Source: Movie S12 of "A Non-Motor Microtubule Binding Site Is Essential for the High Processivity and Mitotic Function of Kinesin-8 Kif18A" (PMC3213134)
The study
The authors ask which parts of the human mitotic kinesin Kif18A determine where it sits on spindle microtubules and how it behaves on them, using truncated versions in cells and purified proteins in vitro.

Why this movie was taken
It is the truncated-protein half of a pair; the companion movie shows the full-length protein. There are no cells here. His-Kif18A 1-777-GFP, lacking the last 121 residues of the 898-residue protein, was purified from insect cells and added at subnanomolar concentration with 1 mM ATP to stabilised (GMPCPP) microtubules from porcine brain tubulin, held on the glass by anti-tubulin antibodies, at 28°C. Single grey panel, TIRF microscopy: bright spots are GFP signal. The microtubules carry rhodamine; no separate microtubule image or polarity label is seen in the sample frames. Images were taken at 1 per second (150 ms exposure in the methods); playback is 20x real time. About half of the file's frames appear to be repeats, so the real time per file frame is unsure. No scale bar or clock.

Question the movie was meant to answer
How do individual molecules of the truncated protein behave on microtubules over time?

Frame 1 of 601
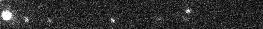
Kif18A is a dimeric kinesin-8 that, in other work, walks toward microtubule plus ends, builds up on kinetochore fibres and dampens chromosome oscillations. Its N-terminal motor heads hydrolyse ATP and step along the tubulin lattice, alternating so that one head stays bound, while its C-terminal tail is thought to carry a second microtubule-binding site that keeps the motor from falling off. The 1-777 protein keeps the heads and much of the stalk but lacks the last 121 residues, so the experiment asks whether it can still land, walk, and stay on long enough to reach and hold an end. GMPCPP keeps the track from growing or shrinking, so changes in the GFP signal should come from the motors, or from bleaching, rather than from track dynamics.

At the start, a few GFP-motors are already bound, well separated and mostly dim, strung roughly along one line that probably marks an unseen microtubule; one lies off that line and may be on another track or on the glass. A far brighter spot near one end must hold many GFPs, either motors gathered at a microtubule end, perhaps the plus end, or a stuck aggregate. A single frame cannot show whether any motor is walking.

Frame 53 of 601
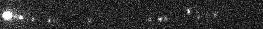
The truncated motors land, walk toward the bright mass for a few seconds and are lost, so few positions stay filled. Followed from one acquired image to the next, one second apart, a far-half motor takes four steps of similar length, and another travels from the far half to near mid-track the same way, each covering about 2% of the visible track per second without reversing. Such steady one-way travel fits heads that hydrolyse ATP and step without the last 121 residues; diffusion should have sent them back as often as forward. Because kinesin-8 walks toward plus ends in other work, the mass probably marks the plus end. Signal then lingers where the second walker slowed, so it paused or other motors landed there.

A bright motor beside the mass stays distinct for several seconds while edging into it, and later another closes on it at the walking pace. The mass is saturated, so it cannot show whether either one was added. Two dim signals sit on the track without advancing; one is lost midway and the other is seen in most images, as inactive or paused motors would be. The off-line motor never travels, so it is probably stuck to the glass.

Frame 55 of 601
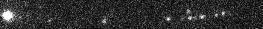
The truncated motors exchange quickly on the lattice: within one second, several are lost and others bind. The motor beside the bright mass is gone. It had been closing on the mass at the walking pace, and one more step of that length would bring it to the mass's edge, so arrival there is as likely as release or bleaching. The mass is unchanged, though its saturation could hide one added motor. Its faint neighbour, too far behind to have arrived, also vanishes and so let go or bleached.

Toward the far half, several bright motors now sit where the lattice was dim or empty. At most a few could be earlier motors one step farther on; the rest lie too far from any previous position and are probably fresh landings from solution. With so many newcomers in a single interval the links are ambiguous, so these motors neither add to the evidence for walking nor count against it. Short stays would fit a motor that has lost its tail tether. The off-line motor and the fixed dim signal on the track remain in place, as expected for stuck or inactive molecules.

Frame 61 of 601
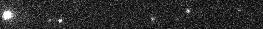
Most truncated motors again leave the lattice within a few seconds, but one walks. At the far end of the track, a dim motor appears and shifts toward the bright mass in two nearly equal steps, one per second, and is still bound. The pace matches that of the earlier walkers, about 2% of the visible track per second, and fits ATP-driven heads that lack the tail better than chance landings or diffusion would.

The group of motors nearer the middle stays in about the same place for two or three seconds, thins and then vanishes almost at once, probably by detachment, since several bleaching together is less likely. These motors bound without much progress, so not every landing starts a run. The motor now bound near the fixed dim signal is too far from the last mid-lattice position to be an obvious continuation of a run, and probably landed from solution.

The saturated mass shows no measurable gain, so lasting build-up is unproven; the off-line motor stays fixed.

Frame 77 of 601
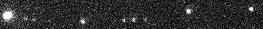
The truncated motors keep landing and leaving, and several now walk at once. In the half nearer the mass, a bright motor lands and takes five steps toward it before it is lost; in the central stretch another starts a run the same way, each at about 2% of the visible track per second. A very bright motor then binds near the far end and begins to advance a little more slowly. Three walkers at separate places, all heading for the mass and none reversing, fit heads that still step without the tail.

Other motors barely move. One bright motor nearer the mass holds its place for two or three seconds, and a dim one beside the path of the first walker stays for several, so binding and stepping are not always coupled. The fixed dim signal fades almost to background for an image or two, as a blinking or briefly displaced molecule might.

Two dim motors sit short of the mass, but none is followed into it, and its saturated signal shows no gain. The off-line signal dims and then returns about twice as bright in place, so a second motor may have stuck there.

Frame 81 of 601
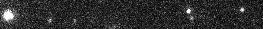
The brightest truncated motor keeps walking. Near the far end of the track it moves toward the bright mass in two nearly equal shifts, one per second, and stays alone and equally bright. With its earlier positions that makes four consecutive steps in one direction, at slightly under 2% of the visible track per second, as expected from heads stepping with ATP; diffusion should also have produced reversals. The missing 121 residues are therefore not needed for stepping, though the movie cannot say how they affect it.

Elsewhere, most stays remain brief. Of the mid-lattice trio, the middle motor, already walking, takes one more step toward the mass and is then lost, while its neighbours are gone first. The bright motor nearer the mass dims in place and is lost, perhaps by partial release or bleaching. New motors land in the emptied far half. The two that were just short of the mass are gone, but they were not seen entering it, and its saturated signal shows no gain, so delivery remains unproven.

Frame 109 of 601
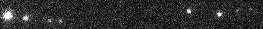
The truncated motors show two behaviours: most walk or leave within seconds, while two fixed signals stay on the lattice without progress. A dim motor in the far half creeps, then takes several steps toward the bright mass before it is lost, and another nearer the middle makes a shorter move the same way. The bright walker followed before is lost at once, so its run ended by release or bleaching.

The two fixed signals do not advance. One, in the half nearer the mass, has been there since the start and is again seen in nearly every image. The other appears in the far half early in this interval and then holds a fairly steady, dim level. Steady occupancy fits one long-bound inactive or paused motor at each site better than repeated recapture; the brief brightening of the far-half site at the end could be a second motor landing on top of it.

Two dim motors appear beside the mass and vanish, and a brighter one lands there later and starts to move closer. None is yet seen entering. The saturated mass shows no gain and has faded slightly since the start.

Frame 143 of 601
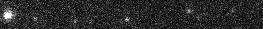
The truncated motors give several clear runs, one of which begins at the far fixed signal. A bright motor lands behind that signal, passes it and keeps stepping toward the bright mass, leaving the fixed signal in place. An occupied site therefore does not stop the walker. Two more runs are followed in the central stretch and the half nearer the mass, one of them slow at first and then faster, so heads lacking the tail can change pace.

The bright motor beside the mass moves closer over several seconds, stalls just short and is then seen against the mass's edge before it is lost. It reaches the end as far as the image can resolve, but the saturated mass shows no lasting gain, so release and merging cannot be told apart.

Both fixed signals on the track vanish late in the interval, the older after more than a minute and the far-half one after nearly half a minute, as inactive motors would on finally releasing or bleaching. The off-line motor ends dimmer but fixed, and the mass has faded further.

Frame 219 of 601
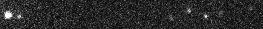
The truncated motors make longer runs here. One is followed from the far half to the middle through about eight consecutive seconds, covering roughly a fifth of the visible track; another crosses the central stretch toward the bright mass, and others repeat this in the half nearer it. All keep close to 2% of the visible track per second and none reverses, so stepping without the tail is well supported and the walkers share a pace. The bright motor in the central stretch, by contrast, does not advance: it is seen at the same place twice and is then lost.

Occupancy is sparse and fluctuates; in a few images no motor can be made out on the track. Near the end of the interval, a bright motor lands a short way from the mass and moves toward it over three images, a little more slowly than the others.

The mass shows no gain despite such approaches; it is now only about half as bright as at the start, so bleaching or loss outpaces anything delivered. The off-line signal dims nearly to background and recovers at the same place, as a blinking stuck molecule or a site that recaptures motors would.

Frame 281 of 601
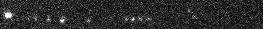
A truncated motor reaches the bright mass. The one that was approaching it takes another step, touches its edge in the next image and has no separate signal after that. Earlier positions link it securely, so this is an arrival at the end as far as the image can resolve; whether it stayed there or let go is hidden by the saturated mass, which shows no gain.

In the far half, a bright motor moves toward the mass, slows and broadens into a signal that was probably several overlapping motors, all soon lost. A similar broad, bright group occupies the stretch nearer the mass for a few seconds and then disappears, probably by release. Later, a dim far-half motor takes several steps toward the mass at a pace near the usual one, while another bound near the same stretch stays put for three or four seconds.

The lattice is nearly empty in several images and holds about nine motors at the end, four of them closely spaced near the middle. Some had already been on the track a moment before; most are fresh landings, and chance is enough to explain the clustering. The off-line motor stays fixed in every image.

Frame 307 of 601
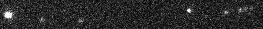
The truncated motors show again that neighbours behave differently. The four clustered near the middle do not advance as a group: one front motor appears to step toward the bright mass and another probably makes a similar move, while the rearmost holds nearly the same place for several seconds. Close spacing alone therefore does not make motors move together. The clearest run is in the far half, where a dim motor crosses otherwise empty track in five consecutive images, all toward the mass, at slightly more than the usual pace.

In the half nearer the mass, a dim signal creeps toward it over about nine seconds, covering only a few percent of the track. A slowly stepping or frequently pausing motor fits this better than the usual walking pace.

Runs still seem to end before the mass: motors bind just short of it at different times and are lost, and its saturated signal shows no gain. Occupancy falls to two or three motors, then about four are seen near the far end while the middle stays bare.

The off-line signal fades and is much brighter in the last image at the same place, which could be a second captured motor or blinking.

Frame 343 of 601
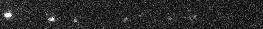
The truncated motors again leave the track almost bare, then reload it, and several of the newcomers walk. The far-end group disperses early, and two bright, closely spaced motors in the half nearer the mass are gone within a second or two. A bright signal then lies off the microtubule line and vanishes, probably a brief glass contact, which cautions that some spots are not lattice-bound.

Once motors return, four runs overlap: one in the far half, one in the central stretch and two in the half nearer the mass. Each is followed through at least four successive images, always toward the mass. The central motor is the fastest of the longer runs and the far-half motor is slower, so the walkers share a direction but not one exact speed. One of those nearer the mass comes almost to its edge before it is lost. Another bright motor there advances only a little, perhaps pausing. A bright motor later appears farther back and then closer, although the first of these moves is long enough that replacement is possible.

The mass shows no gain from the motor that came close. The off-line signal fades nearly to background, recovers and fades again in place, fitting blinking or repeated capture.

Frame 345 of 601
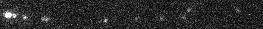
Several truncated motors step together over this one-second interval. Two dim motors in the far half and the bright one nearer the mass are each matched by a signal displaced toward the mass, the far-half pair by somewhat more than the bright one. At least one of the far-half motors and the bright one were already moving this way, so these are continuing runs by heads walking without the tail rather than chance landings. The bright motor is also dimmer and broader afterwards, so it may have been partly lost or may overlap a second molecule.

Other motors exchange. A bright central motor is more than twice as far from its nearest candidate as the other shifts, so it is probably a fresh landing. Two motors now bind close to the mass, one almost touching it, with no earlier position to explain their arrival by walking.

The mass looks larger with its new neighbour beside it, but at this brightness such image-to-image changes are within its ordinary fluctuation, and it remains far dimmer than at the start. This does not show delivery to the end.

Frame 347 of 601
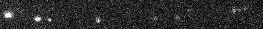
The truncated motors give the strongest evidence so far of walking together. Four bound motors, two dim ones in the far half, the bright central one and the broad signal nearer the mass, are each matched by a signal displaced toward the mass by nearly the same distance. The dim pair and the broad signal appear to be the ones that shifted last time, so they now have three positions each without reversal. That is hard to explain by diffusion or chance landing and fits ATP-driven heads sharing a pace without the last 121 residues. The signal nearer the mass brightens as it moves, perhaps because another motor joined it.

Elsewhere, a dim central motor and the one short of the mass are lost, while new motors bind behind the brightened signal and near the far end. The motor almost touching the mass is gone too. One shift at the shared pace would carry it into the mass, but release would look the same, and the saturated mass shows no gain. The off-line signal fades in place.

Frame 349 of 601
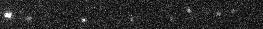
The truncated motors keep walking, and the best case is now close to the bright mass. The bright, broad signal in the half nearer the mass is matched by a much dimmer one displaced toward it by about the usual step, continuing its run through several images; probably most of an overlapping group let go while one motor walked on. Of the dim far-half pair, one takes another step of the usual size toward the mass, and the other is lost.

The remaining links are less secure. The bright central motor's nearest match has moved about twice as far as in the previous second, so it either sped up or was replaced by a new landing. The motors bound near the far end have no match at the usual step either: one signal stays put and another lies about two steps closer, which fits a stationary motor plus a newcomer as well as fast walkers. A sudden doubling of pace in several heads at once is less likely than exchange. A dim motor also lands in the central stretch.

The saturated mass shows no gain, so lasting delivery remains unproven. The off-line signal brightens again in place, as blinking or repeated capture would produce.

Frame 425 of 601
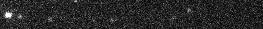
A truncated motor makes the longest fast run of the movie so far. A motor bound near the middle of the track can be followed toward the bright mass for about thirteen seconds, covering roughly a third of the visible track at slightly more than 2% per second, until it reaches a group of other motors and its identity is lost. Heads lacking the last 121 residues can therefore stay on for many steps, although most runs end within a few seconds. Two shorter runs, one in the far half and one in the half nearer the mass, go the same way.

At the start of the interval, the motor that was walking close to the mass takes two more steps, touches its edge and has no separate signal in the next image. This is a second linked arrival at the end. Other motors draw the mass out along the track for one or two images at a time and leave it compact again. Contact is thus repeated but adds no lasting signal, so these motors probably let go or bleach there, though the saturated mass could hide a few.

Between these events the track is nearly bare in some images. A bright fixed signal also appears at the edge of the field, off the track, and the off-line motor flickers in place; both are probably protein stuck to the glass.

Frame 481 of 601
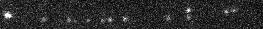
A truncated motor walks slowly for a long time. In the central stretch, a motor lands early in the interval and is seen in almost every image from then on, advancing toward the bright mass by a little under 1% of the visible track per second without reversing; it is still bound at the end, more than twenty seconds later. This is less than half the usual pace but far outlasts the usual run. A slow or partly impaired motor, or one that repeatedly pauses, would fit; separate molecules lining up would not. A faster motor comes up behind it at the usual pace until the two signals merge, so both speeds occur on the same stretch of lattice and the track itself is probably not the cause.

Two motors that sat just short of the mass are lost early, and the track falls nearly bare. By the end, about ten are bound along nearly its whole length. Some, including the slow walker, were already there; the rest landed afresh, and chance is enough to explain the increase. A motor in the far half holds its place for several seconds before a signal moves on from there.

The saturated mass shows no gain. The off-line signal fades and brightens in place, as before.

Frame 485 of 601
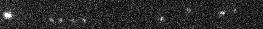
The truncated motors release across the central stretch almost together while the slow walker carries on beside them. Three neighbouring motors there are gone by the next distinct image, and the one closest to the mass is also lost; bleaching would rarely end so many signals at once, so detachment is likelier. Four dim motors then line the half nearer the mass. Two of them were already walking, the slow one and another stepping toward the mass at the usual pace; the other two are probably fresh landings.

A bright far-half motor lands and leaves within about one acquired image. Another motor in the far half shifts toward the mass twice without reversal, but by unequal amounts, so it may be pausing between steps. Near the far end, a bright motor hardly moves and then advances a little, while its faint neighbour stays put. Fast, slow and stationary motors are thus bound at the same moment, so the differences probably lie in the molecules or their local contacts rather than in the buffer or the ATP supply.

The final two images look like a repeat, so they add no evidence. The saturated mass shows no gain; the off-line signal dims in place.

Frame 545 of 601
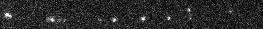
The truncated motors keep exchanging while several walk. The slow walker advances for a few more seconds and is then lost, after about half a minute on the track. A motor in the far half moves toward the bright mass at an intermediate pace, and at least three others, in the far half and the central stretch, take four or more successive steps at the usual pace. The last of these reaches the middle as one of the bright motors bound at the end. Together they show a common direction but a wide spread of speeds.

Near the far end, a dim signal is present in nearly every image of the interval. It moves a few percent of the track at most toward the mass, mostly in one short spell, while the off-line motor does not shift, so this is real motion rather than drift. A single, long-bound motor that is mostly inactive fits this best; its brief bright moments, some lasting only one image, could be other motors passing or landing there.

By the end about ten motors are bound, several of them bright, and a broad signal in the half nearer the mass is probably several together. Motors close to the mass are lost, yet its saturated signal shows no gain. The off-line signal fades and returns in place, as before.

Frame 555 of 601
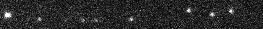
The truncated motors release from the central stretch almost together, then rebind there. Two bright motors mid-track are lost by the next image, leaving that stretch nearly bare, and bright motors soon reappear in it. Several motors letting go is likelier than several bleaching at once, so brief stays still dominate.

The motors that can be linked move slowly. A very bright one near the middle lands and advances toward the mass by two small steps before it is lost, and in the half nearer the mass a dim signal holds its place for a few seconds and then moves toward the mass. Longer displacements in the central stretch exceed the usual step by two or three times, so those are better read as release and fresh landing than as walking. Near the far end, a motor that binds and brightens lies about two steps farther on, which leaves the same doubt.

The persistent far-end signal stays put at a steady level and is bright only in the last image, so a second motor probably landed on it. A dim motor short of the mass vanishes, but the saturated mass shows no gain, so lasting delivery is still unproven.

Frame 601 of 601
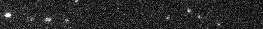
The truncated motors clear almost the whole lattice once more, leaving the half nearer the mass bare, and then rebind until about five occupy the track. Walking continues to the end. A bright far-half motor takes three or four steps toward the mass before it is lost, a second follows it, and one in the central stretch makes a slightly slower run. At the end, a motor in the half nearer the mass has advanced steadily through the last six images and is still bound.

The persistent far-end signal holds its place and then disappears, after nearly a minute in all, as release or bleaching of a mostly inactive motor would look. The off-line motor never moves and is brighter again in many of these images, and other fixed signals lie off the track, so some protein sticks to the glass.

Motors near the mass come close to its edge, but its saturated signal shows no gain and is now about a third of its starting level. Heads lacking the last 121 residues therefore walk one way and sometimes reach the end, but most runs are brief and no lasting build-up is seen. How much the tail adds needs the full-length comparison.

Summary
Kif18A 1-777 keeps the N-terminal motor heads, which hydrolyse ATP and step along tubulin, but lacks the last 121 residues, where other work places a second microtubule-binding site that raises processivity [PMC5399559]. Here motors bind a stabilised track from solution, many walk one way toward the bright mass, and most are lost within a few seconds. One new image per two file frames, at one per second, makes the movie five minutes long.

Linked image by image, short chains of equal steps run toward the mass far more often than away from it, so the mass probably marks the plus end. The usual pace is about 2% of the visible track per second. Typical linked runs last about four seconds and cover a tenth of the track; the longest fast one lasts about thirteen seconds and covers a third (frames 355-381). One motor walks at less than half that pace for nearly half a minute (frames 435-493). Others stay put, such as signals held for a minute or so in the half nearer the mass (frames 1-135) and near the far end (frames 477-583). Some walkers reach the mass's edge and then have no separate signal (frames 215-223 and 341-355). The mass falls to about a third of its starting signal, so no net build-up is seen.

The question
Largely answered for motion: individual truncated motors land, walk toward one end, and usually let go or bleach after a short run, while a minority move slowly or not at all. Dwell at the end is not answered, because the mass is saturated and a motor reaching it cannot be told from one that leaves. No scale bar means speeds are only relative, polarity is inferred, and bleaching or missed faint spots may shorten apparent runs.

In the companion full-length movie, motors take much longer runs, many crossing most of the track to the bright end, at a slightly slower pace if both films share a magnification. The missing tail therefore costs run length rather than the ability to step. Xenopus Kif18A without its tail behaves alike: shorter runs, slightly faster, fewer arrivals at tips [PMC5399559].

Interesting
1. The mass fades steadily, fastest in the first half, while motors keep arriving at its edge. Bleaching of a cluster or aggregate, or loss from the end, may outpace delivery. The fade is certain, though saturation distorts its size; the cause is unknown. Test: unsaturated imaging at varied laser power, with polarity-marked microtubules.

2. Fast, slow and stationary motors share one track, and a fast one catches up with the slow one (frames 447-453). Another walks on past a stationary signal (frames 111-121). Damaged or one-headed motors, or a regulated low-activity state, are possible; I am fairly sure of the behaviours, unsure of the cause. Test: count bleaching steps for each class and vary ATP and the protein preparation.

3. The track seems to clear and reload in bursts (frames 281 and 481), but the number bound per image varies no more than independent landings would produce, so cooperative binding is not needed. I am fairly sure of this, although merged or missed spots reduce the apparent spread. Test: compare landing times and spacings across motor concentrations.

